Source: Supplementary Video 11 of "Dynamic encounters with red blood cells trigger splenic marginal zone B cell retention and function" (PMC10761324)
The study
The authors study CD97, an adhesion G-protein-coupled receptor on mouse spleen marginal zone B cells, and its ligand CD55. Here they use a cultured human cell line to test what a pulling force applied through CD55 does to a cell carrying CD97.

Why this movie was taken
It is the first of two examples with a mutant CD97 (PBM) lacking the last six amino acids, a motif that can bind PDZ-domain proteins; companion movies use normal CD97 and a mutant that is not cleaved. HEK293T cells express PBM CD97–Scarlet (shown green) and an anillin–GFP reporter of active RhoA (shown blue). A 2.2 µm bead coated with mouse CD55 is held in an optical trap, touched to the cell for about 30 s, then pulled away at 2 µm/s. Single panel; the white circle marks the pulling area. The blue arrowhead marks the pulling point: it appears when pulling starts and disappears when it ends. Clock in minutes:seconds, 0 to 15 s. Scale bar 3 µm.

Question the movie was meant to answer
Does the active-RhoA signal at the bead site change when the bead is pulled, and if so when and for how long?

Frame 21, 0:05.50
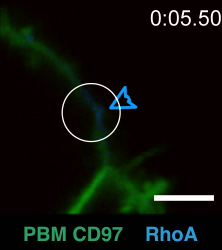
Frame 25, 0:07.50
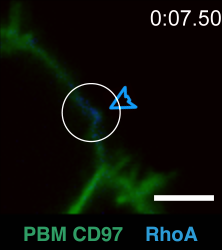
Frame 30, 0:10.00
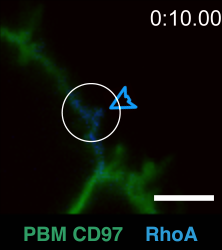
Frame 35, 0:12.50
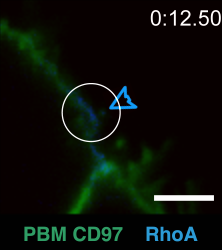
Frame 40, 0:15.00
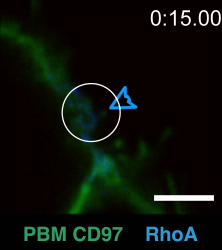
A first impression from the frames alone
The neighbour junction becomes a second, late active-RhoA zone and moves toward the bead site. Seen: reporter strengthens at the vertex from about 11 s, overlaps CD97 that has become compact there, broadens by 15 s, and the vertex moves about half a micrometre toward the bead between 8 and 15 s. By the end it is at least as conspicuous as the bead site. Known: junctions recruit RhoA in response to tension in epithelia. Inference: a pull on one cell's free edge may be relayed mechanically to its cell contact within several seconds. Folding membrane or spontaneous junction remodelling could also explain it.

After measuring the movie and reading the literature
RhoA signal appears late at one neighbour contact
In one cell of one film, an active-RhoA reporter rises under a pulled bead and about 3 seconds later along the nearby edge and at the corner with the neighbouring cell, but no other film clearly repeats this and nothing yet shows that the pull or the contact causes it.

The paper asks whether tugging on CD97 with a CD55 bead raises active RhoA under the bead. The first reader noticed a later rise where the pulled cell meets its neighbour. No film here has an unpulled cell, an inert bead, or reporter in only one cell, so cause cannot be tested.

The rise itself is real, in one cell. In a disc following the corner, reporter sits at 2-6 grey levels until 7.5 s, reaches 19 at 9 s and 31-42 from 11.5 s. CD97 there rises only about 1.25-fold. Onset is about 8.5 s, earlier than reported, and the corner ends as bright as the bead site. It shifts about 0.3 um; the blue patch shifts about 0.1 um. CD97 compaction probably adds to the late broadening but not the onset, when green is flat.

The corner is not a separate zone. Along the outline, the bead site switches on at 5-5.5 s, and the remaining 1.8 um of free edge and the corner together at 8-8.5 s; the junction 1 um beyond follows at about 11 s. I favour an edge-wide cortical rise that includes the corner over a relay of tension specific to the contact. The other film of this mutant also brightens along micrometres of free edge with no neighbour visible, which supports that.

It does not support travel outward from the bead. There the distant edge reaches half its rise at about 7.5 s and the bead site at about 9.5 s, the reverse order, starting about 2 s before the arrowhead, with CD97 climbing later. In the main film, too, weak rises beyond the bead come first, and CD97 near the bead darkens and partly returns as pulling begins, so the bead's own onset and the 3 s lag are confounded. Neighbour filopodia rearrange at about 8 s; spontaneous remodelling remains a serious rival.

Of two other corners that could be measured, none clearly repeats the finding. With normal CD97 the corner fades, with an ambiguous rebound of several seconds during the pull amid vesicle-like spots; with the uncleaved mutant it stays dark, but reporter is barely visible anywhere.

The paper measures only the bead region. Fig. 6g shows this film to 10 s, with blue running down the edge, unremarked, and stops before the bright corner. The nearest paper opened shows active contraction of a neighbour after RhoA activation in one cell. What is left as new is one uncontrolled event: a reason to image beyond the bead, not a demonstrated relay.

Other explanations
1. Tension relayed to the contact, recruiting RhoA there (about 12%). For: lag; left junction arm reporter 2.8 to 12.1 while CD97 falls 86 to 58; vertex as bright as the bead site. Against: adjoining free edge rises at the same time; 0 clear repeats in 2 testable vertices, one ambiguous.
2. Spontaneous contact or ruffle remodelling with its own RhoA pulse (about 20%). For: neighbour filopodia rearrange from about 7.5-8 s; Video 7's vertex fluctuates; both PBM films rise slightly before pulling. Against: no comparable unpulled film, so untested.
3. Membrane folding or focus as main cause (about 12%). For: CD97 becomes compact; fixed-disc green rises 2.4-fold from its minimum. Against: tracked CD97 rises only about 1.25-fold; blue onset has flat green. The clipped blue black level inflates ratios.
4. Trap, bleaching or focus effects (about 6%). CD97 darkens near the bead at 1.5-4.5 s and partly returns, so the bead-site onset, and therefore the apparent 3 s lag, is itself confounded; at the bead both channels rise together (green 16-21 to 38 at 2.6-3.0 um).

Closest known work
Nearest opened: PMC10511242 (passages read). Optogenetic RhoA in one MDCK cell leads to active contraction of its neighbour across the junction. Same: local contractile signal affecting the other side of a contact. Differs: no bead or CD97, traction readout rather than a RhoA reporter at the contact. Left as new: only a single-cell, uncontrolled view of reporter at a contact after a CD55 pull.
PMC10761324 (source, passages and figures read): same movie and bead-site RhoA; vertex and spread not described.
PMC5362241 (passages read): model with experiments on RhoA-myosin fronts at epithelial junctions. Same: spreading or bounded RhoA zones. Differs: no external pull, stable zones over tens of minutes.
PMC4549648 (passages read): tweezer-positioned Sema3A vesicles activate RhoA within 30 s; travelling waves for Cdc42, not RhoA. Differs: chemical cue, growth cones, no contact.
Abstract or opening only, not opened: PMC12384904 (ADGRE5 signalling through G12/13), PMC5980956 (CD97 binds beta-catenin at adherens junctions), PMC11335210 (PKP4 and junctional RhoA).

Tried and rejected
- Corrected on rechecking a check: I had first taken Video 12 as repeating delayed spread away from the bead with CD97 flat or lower. Its distant edge actually rises before the bead circle, and its CD97 rises later. Claim narrowed.
- Corrected on rechecking a check: Video 7's vertex rebound lasts several seconds during the pull, so it is ambiguous, not a clean negative.
- Positive control is poor: the same whole-box measure on Video 7's bead circle (2-4, one sample of 8) barely detects the bead response the authors report, so box negatives in Videos 7, 9 and 10 are weak.
- My first vertex disc (104,186) was misplaced and flat; replaced after a check.
- Constant-speed wave: nominal fit 0.84 um/s, but the data are two steps; not claimed.
- Membrane gathering as sole cause of onset, saturation, repeated frames, background rise: checked and rejected.
- Ten searches were made, several unproductive (for example), so absence from print is not claimed.

